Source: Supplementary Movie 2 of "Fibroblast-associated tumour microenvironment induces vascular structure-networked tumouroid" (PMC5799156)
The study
The authors build a 3D in vitro lung cancer model in a PDMS microfluidic device. A549 human lung adenocarcinoma cells and then NIH3T3 mouse fibroblasts, both in type I collagen, are spun into microwells that open onto a culture-medium channel. Human umbilical vein endothelial cells (HUVECs) are then seeded in the channel, and a passive pump keeps medium flowing (about 2-5 ml/day). They test what fibroblasts do in this setting.

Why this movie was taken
It follows the co-culture with fibroblasts after a tumouroid (multicellular tumour spheroid) has formed. It is a transmitted-light, greyscale time-lapse from a JuLI Stage live imaging system, with no fluorescent marker, so cell types are not colour-coded. It is a single panel: the view shows a length of channel (vertical) and one round-ended microwell opening to its right. Images were taken every 30 min; the movie covers about 5 days. The legend says about 30 min per second of movie, which may not match the playback. No clock or scale bar is visible in the frames supplied.

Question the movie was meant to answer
What happens to the tumouroid and to the cells and matrix in the channel over the days after tumouroid formation, when fibroblasts are present?

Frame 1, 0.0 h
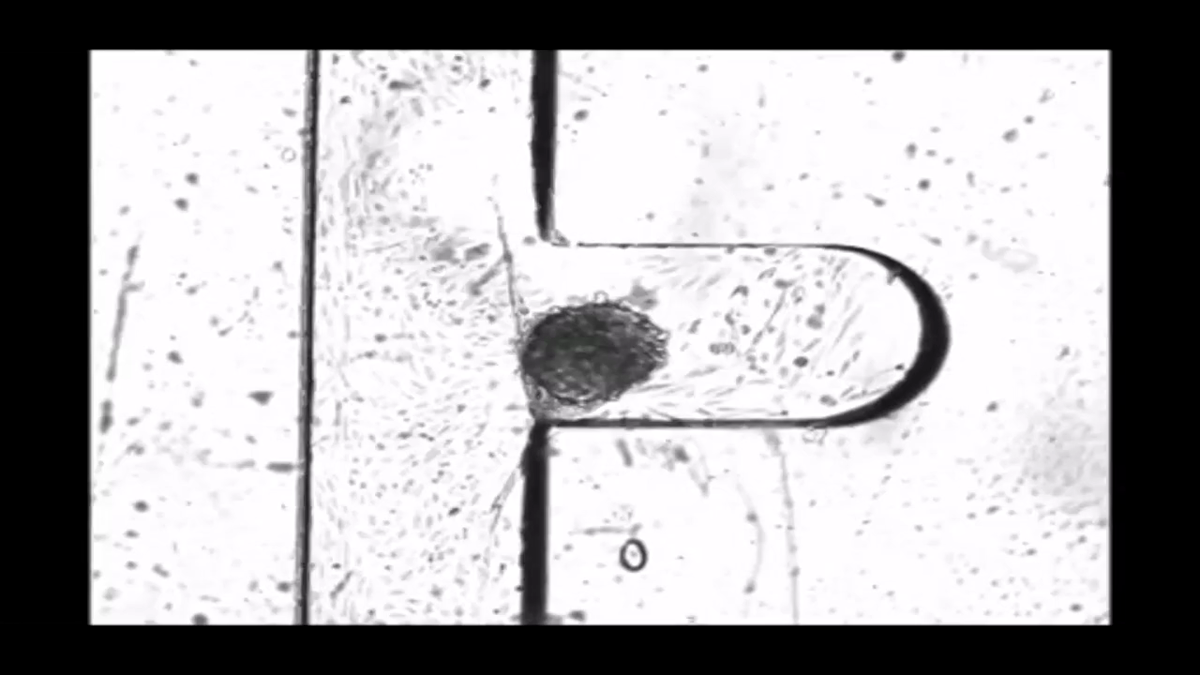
The A549 carcinoma cells have already gathered into a compact tumouroid at the mouth of the microwell. In the companion movie of its formation, which ends at the same scene, the cell-laden gel peels off the well walls, draws a dense cell pellet from the blind end toward the channel and condenses into this mass. Fibroblast forces are known to spread through collagen and contract it [PMC6702460], so the NIH3T3 cells loaded in the gel probably did this, and some probably lie inside the tumouroid, where nothing here distinguishes them. The mass is dark because many cell layers block and scatter the light.

Spindle-shaped cells, probably fibroblasts, spread through the part of the well that the gel has left, so they probably crawl on the well surfaces rather than inside a gel. Elongated cells also populate the channel; these could be HUVECs, emigrated fibroblasts, or both. A straight, branched strand runs from the channel past the tumouroid's channel-facing edge to the lower corner of the mouth. In the companion movie this is the gel's free edge, first concave across the mouth and then drawn straight, so it is probably a cell-and-collagen cord under tension. Overexposure hides whether cells occupy the upper part of the mouth.

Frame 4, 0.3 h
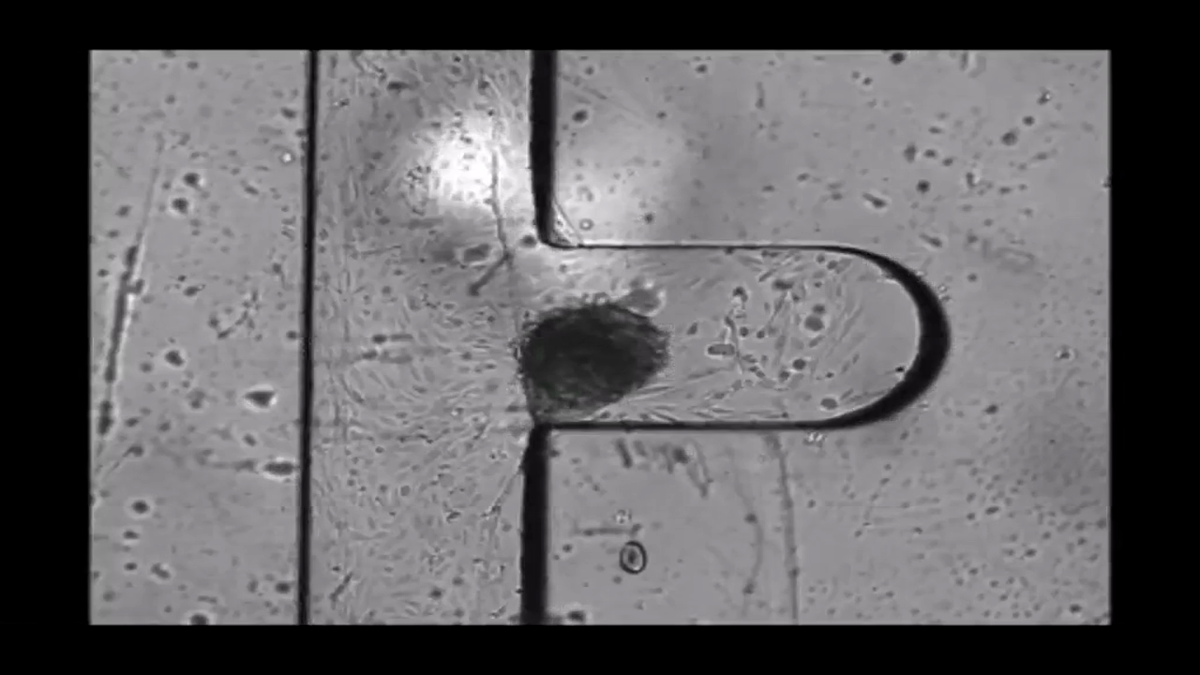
The tumouroid stays in place at the well mouth with much the same size and outline, still joined to the lower corner of the opening. Over so short an interval, neither growth nor bulk contraction of the gel would be expected to show. Its darker, less textured interior comes from the change in exposure and probably focus, not from necrosis or compaction.

Faint elongated cells are now visible in the upper part of the well mouth, which overexposure had hidden. The stromal population, probably mainly fibroblasts inside the well, therefore surrounds much of the tumouroid, giving it possible mechanical contacts on several sides.

The branched strand persists in the channel, but its stretch toward the tumouroid is now faint. A focus difference could explain this, so I would not yet call it a release of tension or a break.

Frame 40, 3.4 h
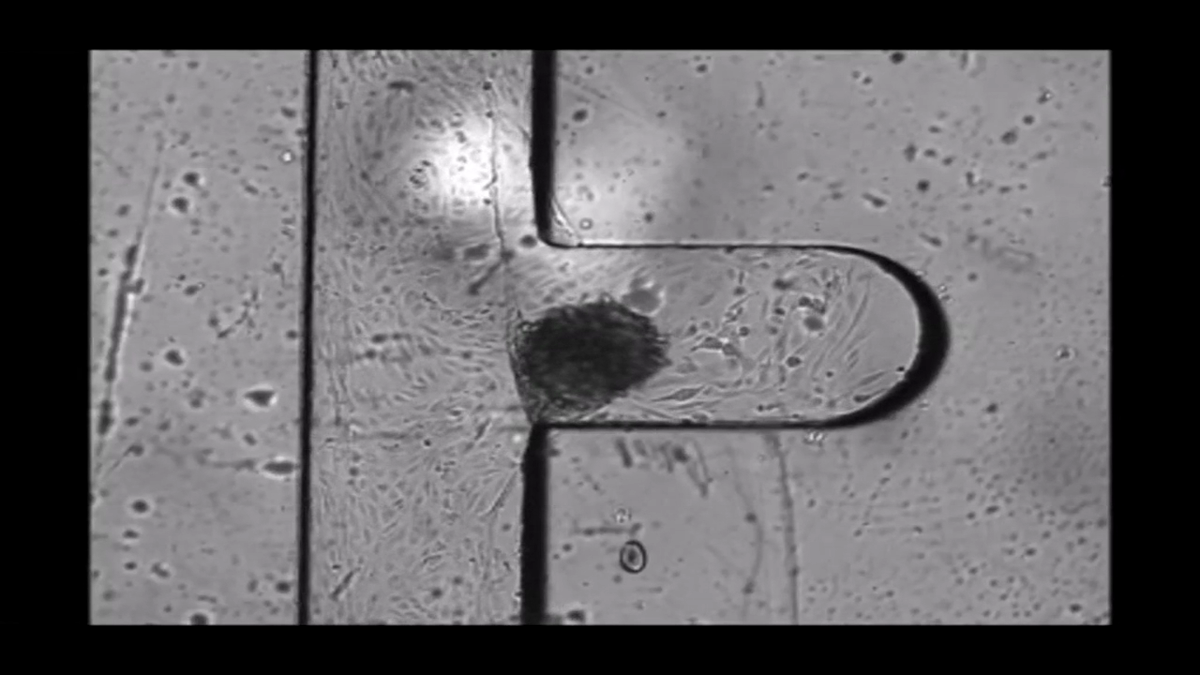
The tumouroid holds its size and position while the stromal cells around it crawl and change shape. Within the well, rounded and branched cells rearrange from one half hour to the next, and long spindle cells become clearer between the tumouroid and the lower wall. Probably these are NIH3T3 fibroblasts extending and retracting adhesions on the well surfaces that the contracting gel left behind, though some of the rounded cells could be loose A549 cells; some of the added clarity may be focus. They do not visibly drag the tumouroid into the well, so any pulling is balanced by its attachments or too weak to move it.

At the channel-facing side, a thin margin has gradually shifted slightly into the channel and now forms a smooth edge running to the lower corner. This could be a sheet of cells and collagen drawn tight by channel cells, rather than tumour growth, which would be slow over three hours. The strand's faint link to this edge is visible again, favouring the focus explanation over a break.

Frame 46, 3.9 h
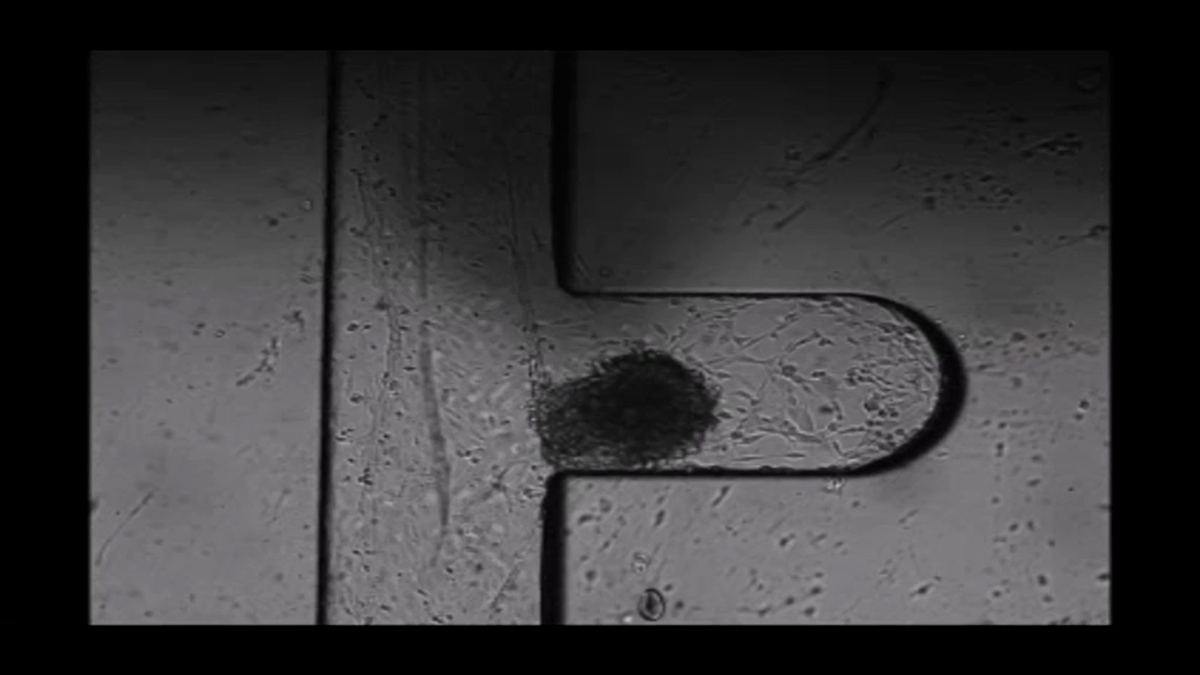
The co-culture looks considerably further along than half an hour allows. The whole device has shifted in view and the lighting and focal plane have changed, so recording was probably interrupted, and I would not calculate rates across this step.

Measured against the well walls, the tumouroid now reaches deeper into the well and its silhouette is about a quarter larger, while its channel-facing edge has hardly moved. Its dense core lies further inward, and a looser, granular shoulder of cells fills the mouth toward the lower corner. Growth or spreading of marginal cells therefore explains the change better than displacement alone, with fibroblast pulling a possible contributor.

Branched and spindle-shaped cells, probably mainly fibroblasts, form a network from the tumouroid to the well's rounded end, which had looked largely empty. Migration and division would explain this given a gap, though a different focal plane may also reveal cells already there.

The strand still meets the tumouroid's channel-facing edge, so that connection persists. A thick dark line along the channel is probably a mark on the device rather than a cell cord, because it appears at full length together with new scratches and smudges outside the channel.

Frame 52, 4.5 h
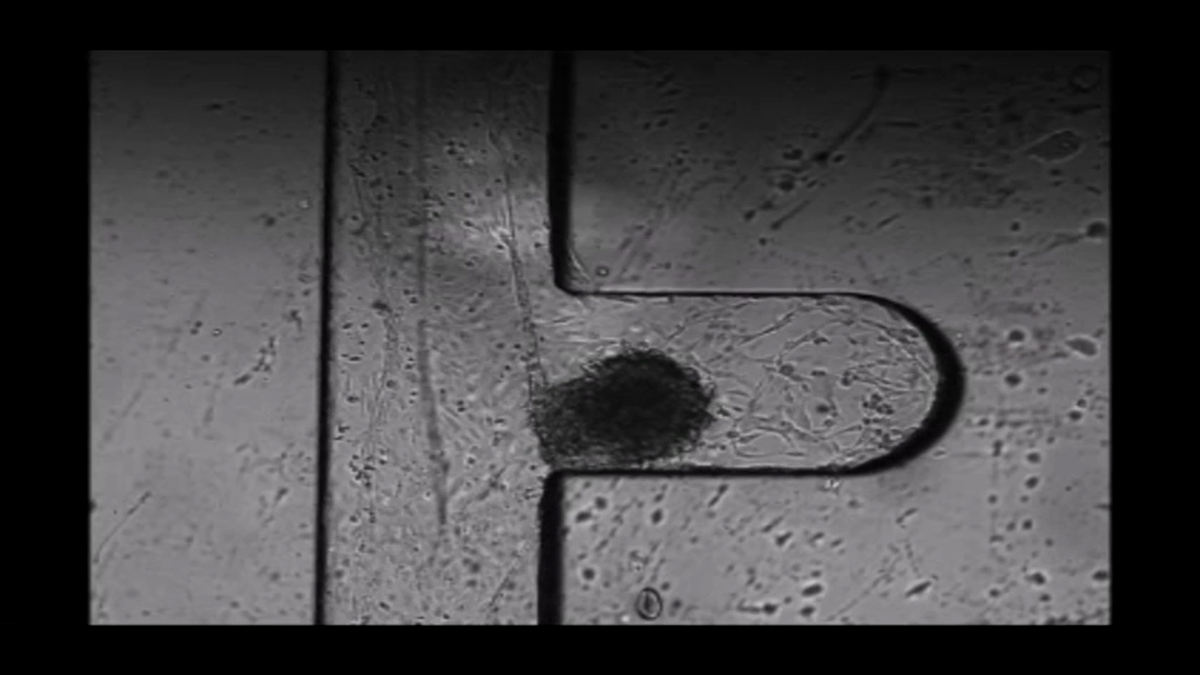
The tumouroid keeps its size, shape and place against the well walls, so the deeper position seen after the probable break is now stable. Any pull from the stromal cells is too weak or too well balanced to move it in this interval.

The stromal cells within the well look longer and thinner, and their contacts with one another have rearranged, while a cluster near the rounded end stays put. Probably fibroblasts are remodelling their protrusions, though a changed focal plane could account for part of this.

With the shading lifted, the strand can be followed from far up the channel, with side branches, to the tumouroid's channel-facing edge. Elongated cells lie crosswise between it and the well, suggesting a connected, perhaps tensioned, cell-matrix sheet across the mouth. A second, thinner cord runs lengthwise nearer the opposite channel wall. Between them the two cords span nearly three-fifths of the channel's width, and they could be the edges of one layer of cells and collagen lining the channel; collagen itself is not visible, so this is a guess.

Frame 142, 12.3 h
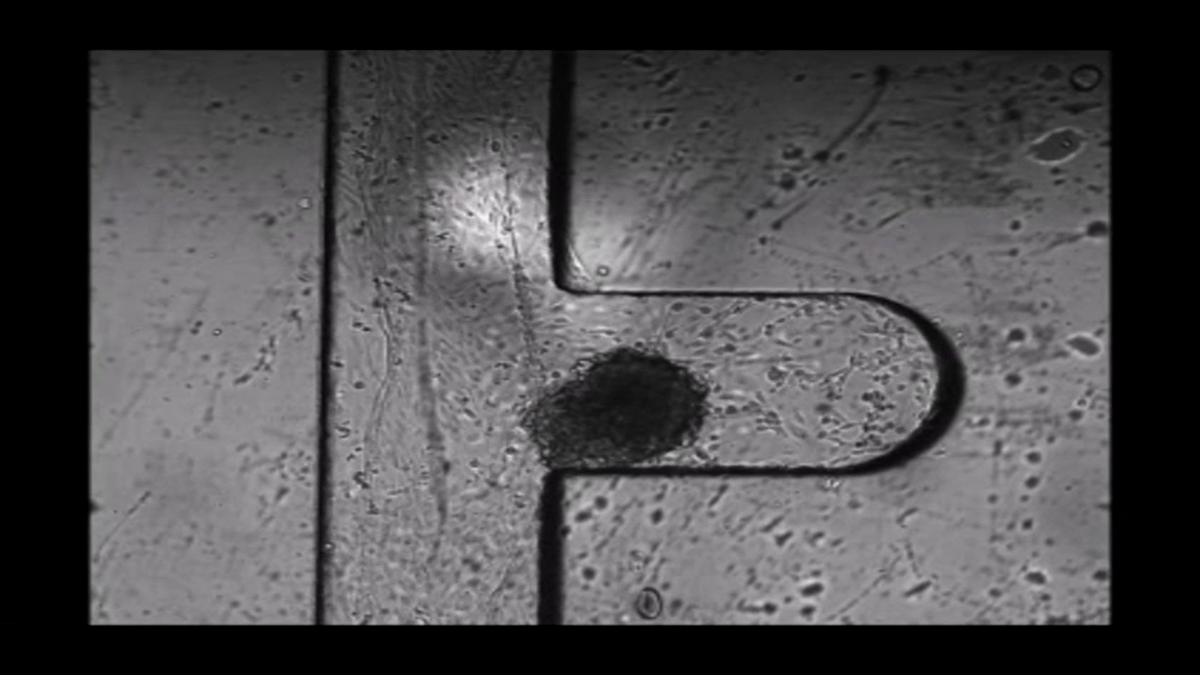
The tumouroid is creeping slightly toward the channel. Its channel-facing margin, drawn straight to the lower corner at 4.5 h, now bulges past the well mouth, while its inner edge has retreated a little from the well's rounded end. Because both edges move the same way against fixed walls and overall size barely changes, a slow pull or a release of restraint fits better than growth. Marginal A549 cells spreading outward could add to the bulge.

The strand persists up the channel, but its lower end has become granular and faint and no longer sets a taut edge on the tumouroid. The connection may be loosening or being covered by cells, so my tensioned-sheet reading is weaker at this end.

Within the well, the long, thin stromal cells gradually give way to shorter, rounder and seemingly more numerous ones. Probably fibroblasts are retracting protrusions, with some perhaps dividing; a focal drift could contribute. Fewer stretched cells may mean less inward pull on the tumouroid. The channel stays densely populated.

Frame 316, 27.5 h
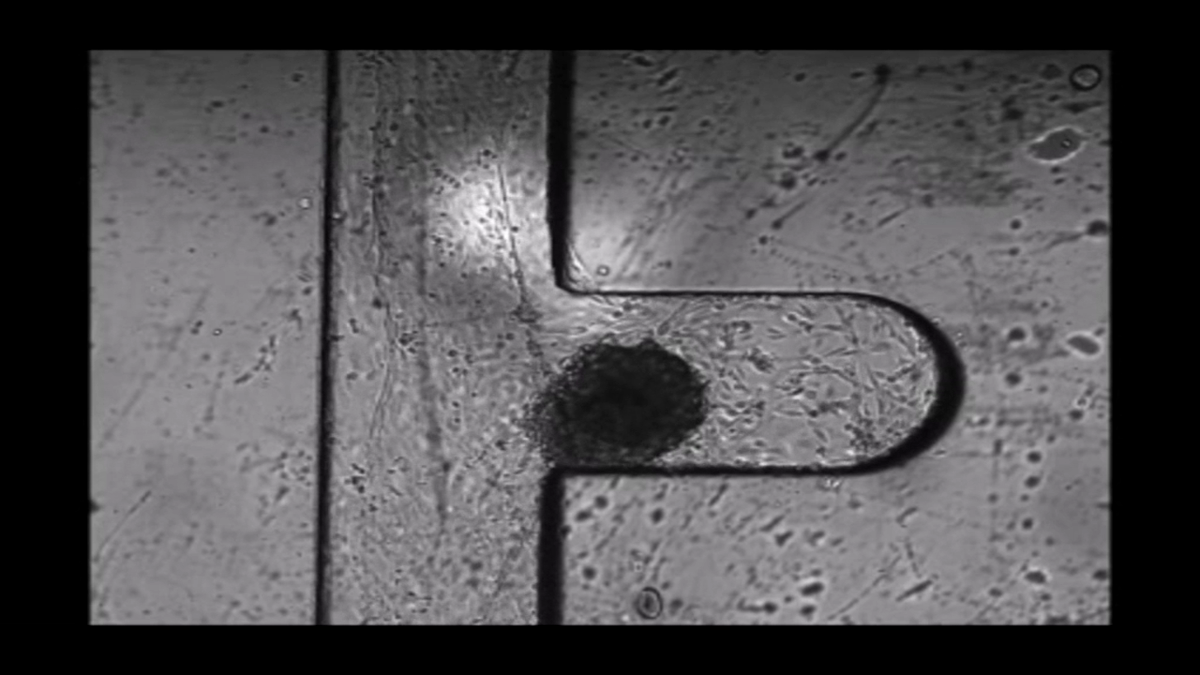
The tumouroid stops creeping toward the channel: its inner edge and channel-facing tip barely move over 15 hours. Its dense part becomes rounder and slightly broader, extending a little toward the upper wall and into the looser shoulder at the mouth, and its silhouette gains about a tenth. A549 division could thicken it, as could shoulder cells being drawn into the mass; the change doesn't separate these.

The stromal cells in the well elongate again, gradually replacing the short, rounded forms with spindles and branched cells, and the cluster near the rounded end loosens as they spread. These are probably fibroblasts re-forming adhesions. My suggestion that fewer stretched cells meant less inward pull is now weaker, because their return doesn't draw the tumouroid inward.

Elongated cells remain between the tumouroid and the upper corner of the mouth, and slender processes reach its upper edge. The strand, studded with granular cells, can again be followed to the shoulder, so covering or focus explains its earlier fading better than loosening. Near the mouth it keeps its place, as does the cord near the opposite channel wall, so this part of the channel layer is not yet visibly narrowing. Contacts on both sides could balance the pull and hold the tumouroid still.

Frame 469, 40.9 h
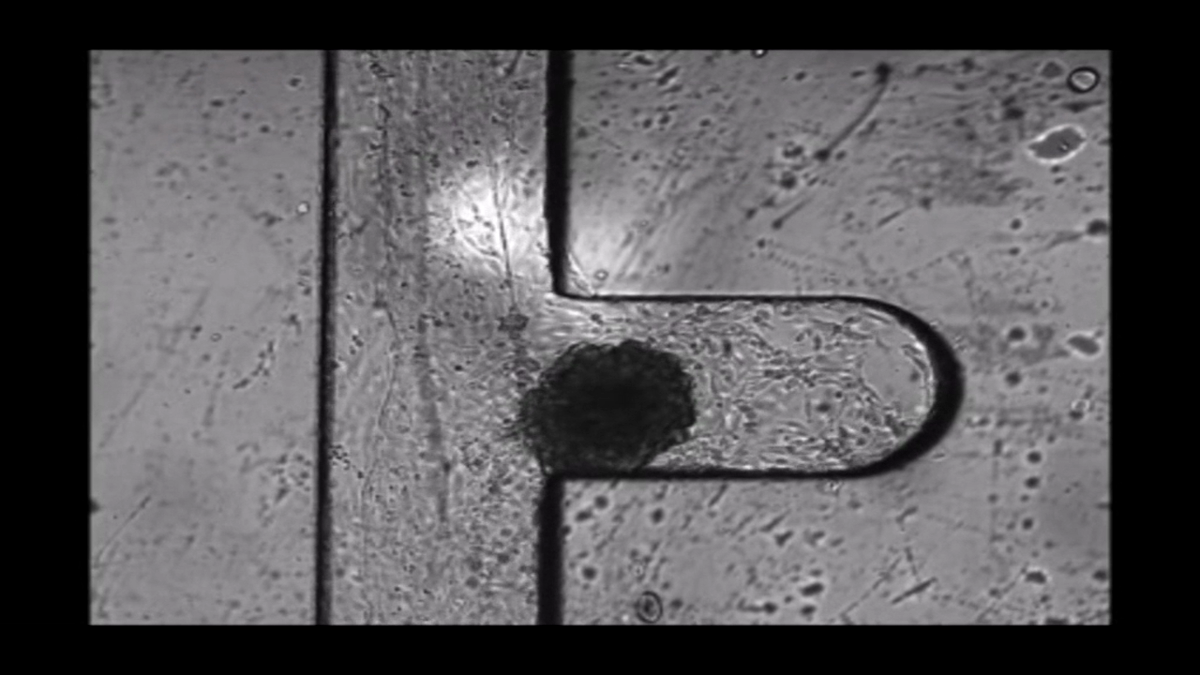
The channel's cell layer begins to narrow and the tumouroid resumes its creep with it. From about 28 h the strand and the cord near the opposite wall both move toward mid-channel, and the distance between them falls from nearly three-fifths to about half of the channel's width. Over the same hours the tumouroid's inner edge retreats from the well and its channel-facing margin advances, slowly at first and faster after about 34 h. The strand moves even far from the tumouroid, and the opposite cord moves the other way, so the tumouroid is not simply pushing them. Contraction of a cell-and-collagen layer that also draws the tumouroid outward fits better, though no force is measured here.

The tumouroid's loose, granular shoulder darkens into the main mass, leaving a more uniformly dense body with a lobed margin. Marginal A549 cells probably tighten their contacts or multiply into more layers. A compact clump of cells gathers at the lower end of the strand.

The stromal cells in the well stay spindle-shaped but redistribute: they crowd beside the tumouroid and align through the gap at the upper mouth, while a cell-poor patch opens near the rounded end by about 34 h and persists. Probably fibroblasts are migrating toward the tumouroid and out along the gap.

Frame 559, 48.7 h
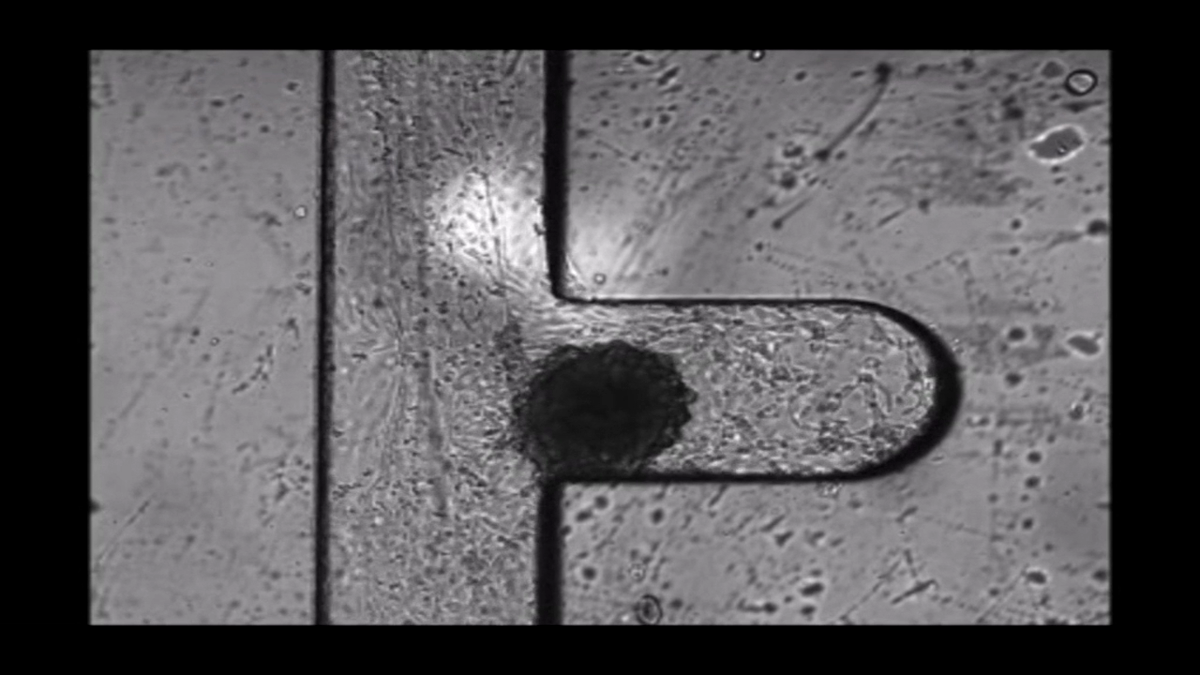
The stromal cells repopulate the well while the tumouroid edges further toward the channel. The cell-poor patch near the rounded end, still open at about 46 h, fills with branched and spindle-shaped cells over the last few hours, leaving smaller gaps between them. These are probably NIH3T3 fibroblasts migrating back and dividing.

At the upper mouth, elongated cells become more crowded and lie parallel through the gap between tumouroid and wall. Their pattern drifts toward the channel, so cells are probably streaming out of the well here, or being carried by the layer they grip. The cells beside the tumouroid's inner edge show no such drift, which gives no support to a push from within the well.

The tumouroid's inner edge and channel-facing margin both shift slightly channelward, and its outline becomes a little rounder, with a silhouette about a twentieth larger. The cords along the channel keep closing on each other, to less than half of the channel's width. The clump on the strand loses its compact form and blurs toward the tumouroid, probably as its cells spread, though focus may contribute. A slow pull from the contracting channel layer fits these movements best.

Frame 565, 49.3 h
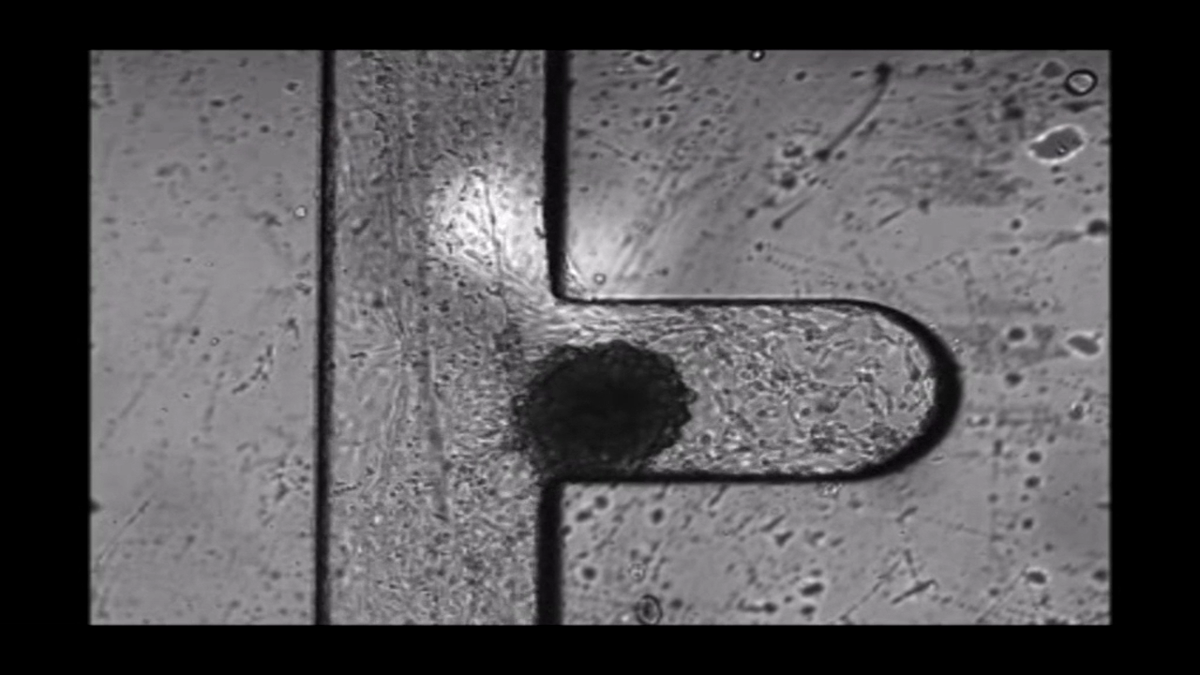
The tumouroid holds its position, outline and lobed margin over this half hour, so its channelward creep is too slow to show at this interval, and any pull or push on it acts over many hours.

The stromal cells around it are far more mobile. Between the tumouroid and the rounded end, cells that were crowded together now look more separate and slender, with changed contacts, while the curved cells bordering small gaps near the rounded end partly persist. Probably NIH3T3 fibroblasts are extending and retracting protrusions; a slight focus change may exaggerate the difference. The patch that had just been repopulated stays occupied.

Elongated cells also remain parallel through the gap at the upper mouth, so that alignment outlasts the rapid reshuffling deeper in the well. This fits a guiding wall or stretched collagen, but doesn't separate the two.

